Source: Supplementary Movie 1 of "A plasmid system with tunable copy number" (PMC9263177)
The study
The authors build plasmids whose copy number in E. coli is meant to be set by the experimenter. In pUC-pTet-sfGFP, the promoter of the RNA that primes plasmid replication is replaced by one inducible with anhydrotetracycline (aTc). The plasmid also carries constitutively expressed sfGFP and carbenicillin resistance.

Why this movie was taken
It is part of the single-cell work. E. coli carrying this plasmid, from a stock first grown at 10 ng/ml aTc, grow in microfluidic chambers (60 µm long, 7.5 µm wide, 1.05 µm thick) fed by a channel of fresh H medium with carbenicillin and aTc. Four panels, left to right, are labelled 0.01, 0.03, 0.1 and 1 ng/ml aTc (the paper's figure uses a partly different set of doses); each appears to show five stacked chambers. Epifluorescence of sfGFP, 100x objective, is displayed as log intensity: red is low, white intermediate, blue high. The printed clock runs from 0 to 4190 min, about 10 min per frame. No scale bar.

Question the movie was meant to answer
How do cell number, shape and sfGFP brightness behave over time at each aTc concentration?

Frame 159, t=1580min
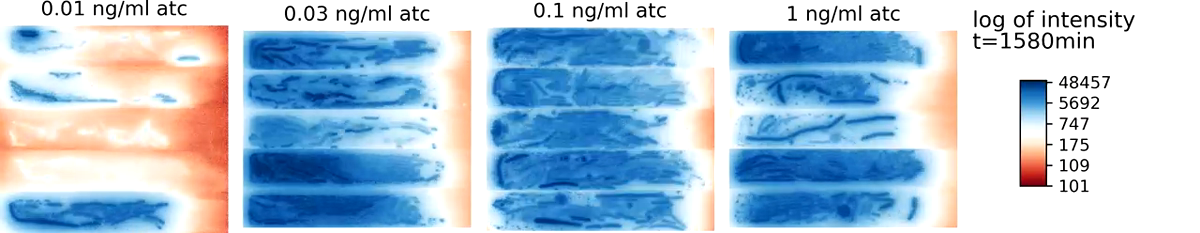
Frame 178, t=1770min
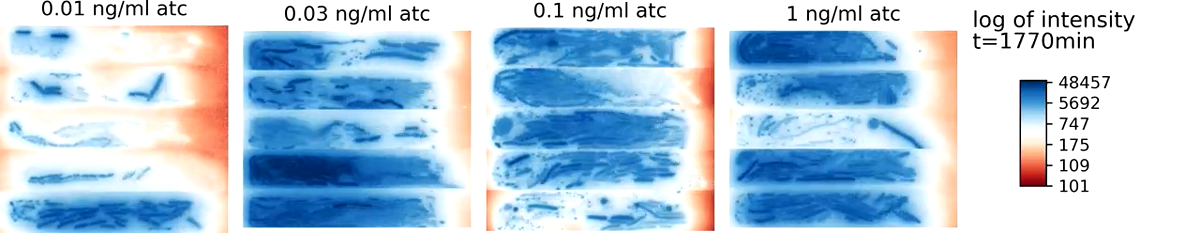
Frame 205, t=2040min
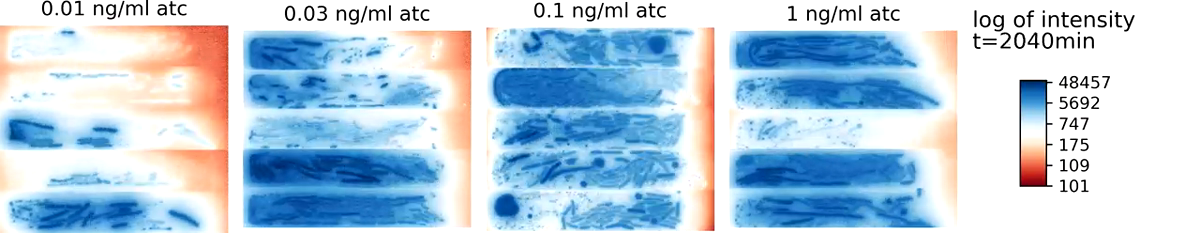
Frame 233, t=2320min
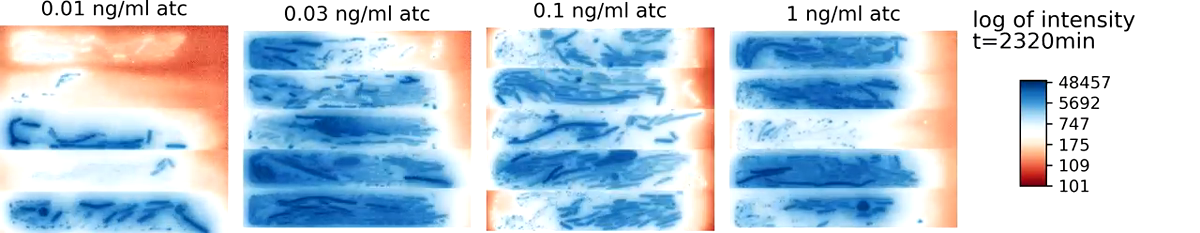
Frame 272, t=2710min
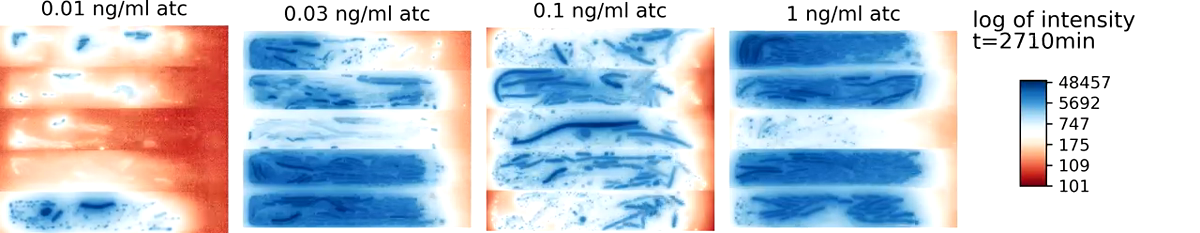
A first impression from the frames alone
A giant disc-shaped E. coli cell concentrates sfGFP for hours, then empties within one frame interval. Seen: a small round body widens from about 4 to 8-10 µm over roughly 400 min. It nears the top of the brightness scale, becomes an even pale patch at frame 228 and is cleared by 229, while nearby rods stay in place. Inference: the chamber is only 1.05 µm deep and rods already nearly fill that depth, so the body must be a flat disc. Its extra brightness then suggests more sfGFP per volume, not just a thicker cell. Synthesis would be outrunning expansion, perhaps through plasmid runaway in a cell that cannot divide. Roof and floor may also support a weakened envelope, which could explain hours of survival without a known osmoprotectant. Established: bacteria squeezed in shallow slits can take wide irregular shapes without losing all their wall, so wall deficiency is not proven.

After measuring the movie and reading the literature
Giant round bacterium brightens for hours, then bursts
In a chamber about one micrometre deep, one round E. coli cell spread over about seven hours to roughly 6 µm across while its fluorescence per area rose 2.6- to 4-fold, then burst within one 10-minute frame; all seven round bodies timed in this movie ended that abruptly, but brightening was found in only two of the four whose brightness could be followed, and the cause of the swelling was not tested.

Not testable from this file: chamber depth over time, wall integrity, plasmid number and the role of carbenicillin. There is one compressed single-channel movie and no replicate.

The observation itself is real. At the closed end of the bottom 0.1 ng/ml chamber a dim round body, present by frames 178-180, brightens in place. Between 188 and 226 it spreads from 2.6 to 5.9 µm equivalent diameter, becoming lobed after about 207. Signal per area rises 2.6-fold before a hazy stretch and 4.1-fold overall, against about 1.16-fold expected from size and blur (model). The profile is flat-topped, which rejects a sphere but does not measure thickness. Between 227 and 228 most signal is lost; an even cloud fills the closed end and is gone by 229. I read this as lysis.

Synthesis outrunning area growth is supported for this body: 38 against 64 min doubling early on. The early total rate is near the paper's mean growth rate, 0.0172/min (Fig. 3D), so runaway is not required, though not excluded. More protein per volume follows only if the roof did not lift. A filament in the same panel is as bright, so brightness alone does not mark the disc out.

Counting narrows the story. Seven of seven large round bodies timed at 0.1 and 1 ng/ml vanish within one frame interval, but they were chosen because they ended, and a smaller round object persists to the last frame. A clear cloud is seen in one of seven. Brightening is seen in two of four followed; one stays level and one rises, then falls. A slab fits better in two of three.

The paper describes bright elongated non-growing cells and lysis. I found no round giants in its text, Fig. 3, or Figs S1, S2 and S7-S9. Pages with S3-S6 were read as text only.

The nearest study opened, PMC7991099, shows penicillin-treated E. coli under a 1.1 µm ceiling becoming large and round and, in air, lysing within 9 h. Giant protoplasts grow and make GFP for hours. Both used sucrose. Compressed walled cells kept GFP density constant. What remains new is small: rising sfGFP per area in two flattened cells in tryptone-NaCl medium. Envelope failure is my leading cause at about 45%, plasmid overload about 30%. Roof and floor replacing an osmoprotectant is speculation worth a test.

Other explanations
1. Plasmid overload blocking division, swelling secondary (about 30%; untested). For: filaments equally bright; authors assign bright non-growing cells to overload; one body starts as a bulge at the tip of a bright filament (1 of 7, by eye). Against: the disc's early total rate, 0.0182/min, is near the paper's mean cell growth rate at this dose, 0.0172/min (Fig. 3D), then slows, so runaway is not required. It is not excluded.
2. Walled cell widened by squeezing (about 15%). For: E. coli grow as pancakes under compression. Against: there GFP density stayed constant and cells divided.
3. Roof lifting (about 15% as the main source of rising signal per area). A slab profile does not measure thickness, so a check argues against a sphere or dome but not against even lifting. No focal series exists.
4. Clump of cells (about 5%). Against: smooth interior and simultaneous emptying.
5. Blur, glare or scaling alone (below 5%). Against: 2.6x before the haze, against about 1.16x modelled from size. For part of it: the 206-212 step overlaps haze.
Rivals 1-2 compete with envelope failure; rivals 3-5 question the measurement, so these numbers do not sum to one.

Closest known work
Nearest, PMC7991099 (passages opened): penicillin-treated E. coli under 0.7 or 1.1 µm ceilings; at 1.1 µm large and spherical with a vast periplasm; in air they lyse within 9 h. Same: depth, swelling, hours of life, lysis. Differs: sucrose/magnesium medium; drug deliberately used to inhibit the wall; no sfGFP density in the passages read.
PMC6463199 (passages opened): giant protoplasts to about 10 µm, volume doubling 1.12 h, GFP rising to 8 h. Same: growth with protein synthesis, and area doubling of 64 min here is similar. Differs: sucrose medium, 50 µm deep chambers, induced GFP in population histograms.
PMC4471898 (passages opened): compressed walled E. coli become pancakes; GFP density constant, division continues.
PMC8372035 (passages opened): beta-lactam bulges last about 3 min without osmotic shock, tens of minutes with it.
PMC9603335 (passages opened): beta-lactam L-forms in osmoprotective medium.
PMC4601790 (abstract only): flattened E. coli in theory.

Left as new: a time course of sfGFP per area rising in a flattened giant cell (2 bodies) in tryptone-NaCl medium with carbenicillin and no osmoprotectant named in the recipe I read.

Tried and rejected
- Round bodies in general concentrate sfGFP: rejected, 2 of 4.
- Discs brighter than any other cell: rejected, a filament matches them.
- Debris swept by the body: unproven. Texture in the footprint fell from 0.050 to 0.009, but with the seed area excluded only 0-1 spots existed beforehand.
- Early disc/rod ratios (184-193): discarded, fixed box larger than the body.
- Half-max tracking before 186: discarded, it jumps between objects.
- First profile run gave NaNs; replaced by a check. The 1 ng/ml body at 394 was indecisive there (slab 0.079, sphere 0.074).
- Automatic round-body census: incomplete; it missed two bodies found by eye, so no dose dependence is claimed.
- Release kinetics: not fitted, one frame only.
Tests the claim needs but which cannot be run here: focal series or known roof position; wall and membrane labels; plasmid count; drug-free and deeper chambers; raw images.

